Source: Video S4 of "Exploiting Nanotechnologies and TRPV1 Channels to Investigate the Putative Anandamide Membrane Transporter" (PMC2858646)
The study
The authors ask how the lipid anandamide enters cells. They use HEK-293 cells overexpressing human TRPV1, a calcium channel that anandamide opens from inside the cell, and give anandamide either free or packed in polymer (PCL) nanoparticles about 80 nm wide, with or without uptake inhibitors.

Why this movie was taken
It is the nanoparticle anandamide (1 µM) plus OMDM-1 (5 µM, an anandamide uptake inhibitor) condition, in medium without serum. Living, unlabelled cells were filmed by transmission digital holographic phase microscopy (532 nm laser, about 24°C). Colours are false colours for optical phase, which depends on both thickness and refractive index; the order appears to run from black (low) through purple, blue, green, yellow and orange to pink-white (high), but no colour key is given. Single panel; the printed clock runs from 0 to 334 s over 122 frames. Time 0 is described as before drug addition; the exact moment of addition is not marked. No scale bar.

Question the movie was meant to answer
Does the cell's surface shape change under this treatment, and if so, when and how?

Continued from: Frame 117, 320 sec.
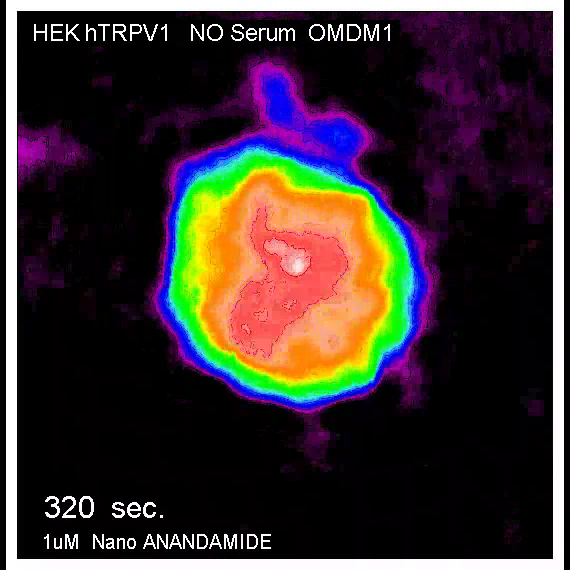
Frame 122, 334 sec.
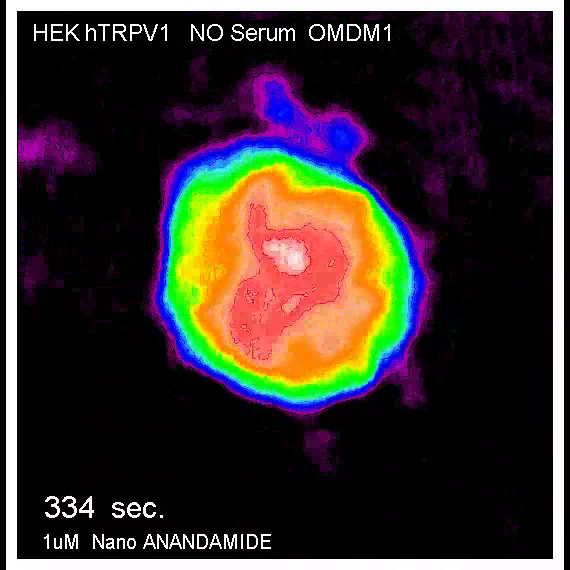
The cell is settling and partly recovering after its contraction and blebbing: no new bulges appear, and the two lobes beside the skirt's former site stay joined to the body. The outer lobe shortens slightly and the space between the lobes remains filled, so cytoplasm may still be draining toward the base. The body's footprint grows about 3% from 320 s although the medium is darker, and it becomes rounder as the shoulder away from the neighbour fills out, suggesting that cortical tension is easing. It is still about 13% smaller than at 227 s. The thin process on that flank persists.

Overall, the surface stayed smooth until the body began to draw in at about 233 s. Bulges and outgrowths followed from 239 s and spread until about 260 s; most then retracted, and the body shrank to a minimum around 300 s before widening again. A delayed, partly reversible response fits nanoparticle-delivered anandamide eventually reaching TRPV1 despite OMDM-1. That remains a guess: calcium was not measured, the addition time is inferred, and one cell cannot exclude stress or a direct OMDM-1 effect.

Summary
TRPV1 is thought to open when anandamide reaches it from inside the cell. The resulting calcium entry can weaken or contract the actin cortex, so surface shape is an indirect readout. Here the lipid arrives in nanoparticles while OMDM-1 opposes uptake.

The cell kept a smooth, domed surface from 0 to about 230 s, apart from a reconstruction failure at 27 s that probably marks drug addition: in the study's free-anandamide movie the same failure comes just before the drug label first appears complete. During this time its dense contents kept rearranging, and shallow dents came and went. The body began to draw in at about 233 s, and bulges appeared within seconds between 239 and 243 s. Activity spread until about 260 s, including an outgrowth from the skirt, then most bulges shrank. Outgrowths from the shoulder and skirt met at 265 s to form an arch, whose far end filled as a bulb by 276 s, then pulled back into two joined lobes by 320–334 s. The body stayed compact, so the cell did not simply lyse. Delayed anandamide delivery to TRPV1 fits this sequence, but calcium was not measured.

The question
Yes, the surface changes, late and abruptly. It is smooth at 0, 33 and 83 s; the footprint is 4% smaller at 235 s than at 227 s, a small point shows at 239 s, and at 243 s there are several bulges on a footprint 14% smaller. At 334 s two lobes remain on a smaller, rounder body.

How is only partly answered. At 243 s the flank lobe extends past the former edge, but the shoulder bulge lies within it and the lower patch lies near an old process, so retraction explains part of the pattern. The later protrusion beside the skirt reaches about a quarter of a cell diameter past the former edge and is true outgrowth.

The companion movies help with cause. Nanoparticle anandamide without OMDM-1 gives a bulge by about 33 s on its clock. Free anandamide gives beads and bulges about 75–95 s after its probable addition. The movie captioned free anandamide plus OMDM-1 states no events up to 1400 s. The roughly 212 s delay here therefore fits an inhibitor that slows but does not stop the nanoparticle response. Each is one cell or field, no vehicle or empty-particle control is shown, and the OMDM-1 companion is itself printed "Nano ANANDAMIDE", so its identity rests on its caption.

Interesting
1. The body contracts before it bulges and partly recovers: the footprint reaches about 20% below its 227 s value near 300 s and is 13% below at 334 s. It is smaller by 243 s but clearly rounder only later. Central phase rises slightly at 243 s and is lower by 300 s, which suggests contraction followed by flattening or loss of contents. I am confident of the shrinkage, less sure of its cause. Integrated phase with background correction, plus confocal volume and adhesion labels, would test it.

2. The late protrusion apparently moved material to its tip, then back toward the body, with a fairly steady total phase while it did so. I am moderately sure of the retraction and less sure of the flow, because a swinging protrusion could look similar. Membrane and actin markers, with and without blebbistatin, would test it.

3. The neighbour's facing edge also faded from about 260 s, as the skirt between the two cells was lost. This could be a shared response or a tilt in the phase baseline. A wider field would tell.

4. Onset was sudden after a long quiet period, which could reflect a calcium or tension threshold. This is a guess from one cell. Simultaneous calcium imaging, empty nanoparticles, OMDM-1 alone, a TRPV1 blocker and cells lacking TRPV1 would separate a threshold from stress or chance.

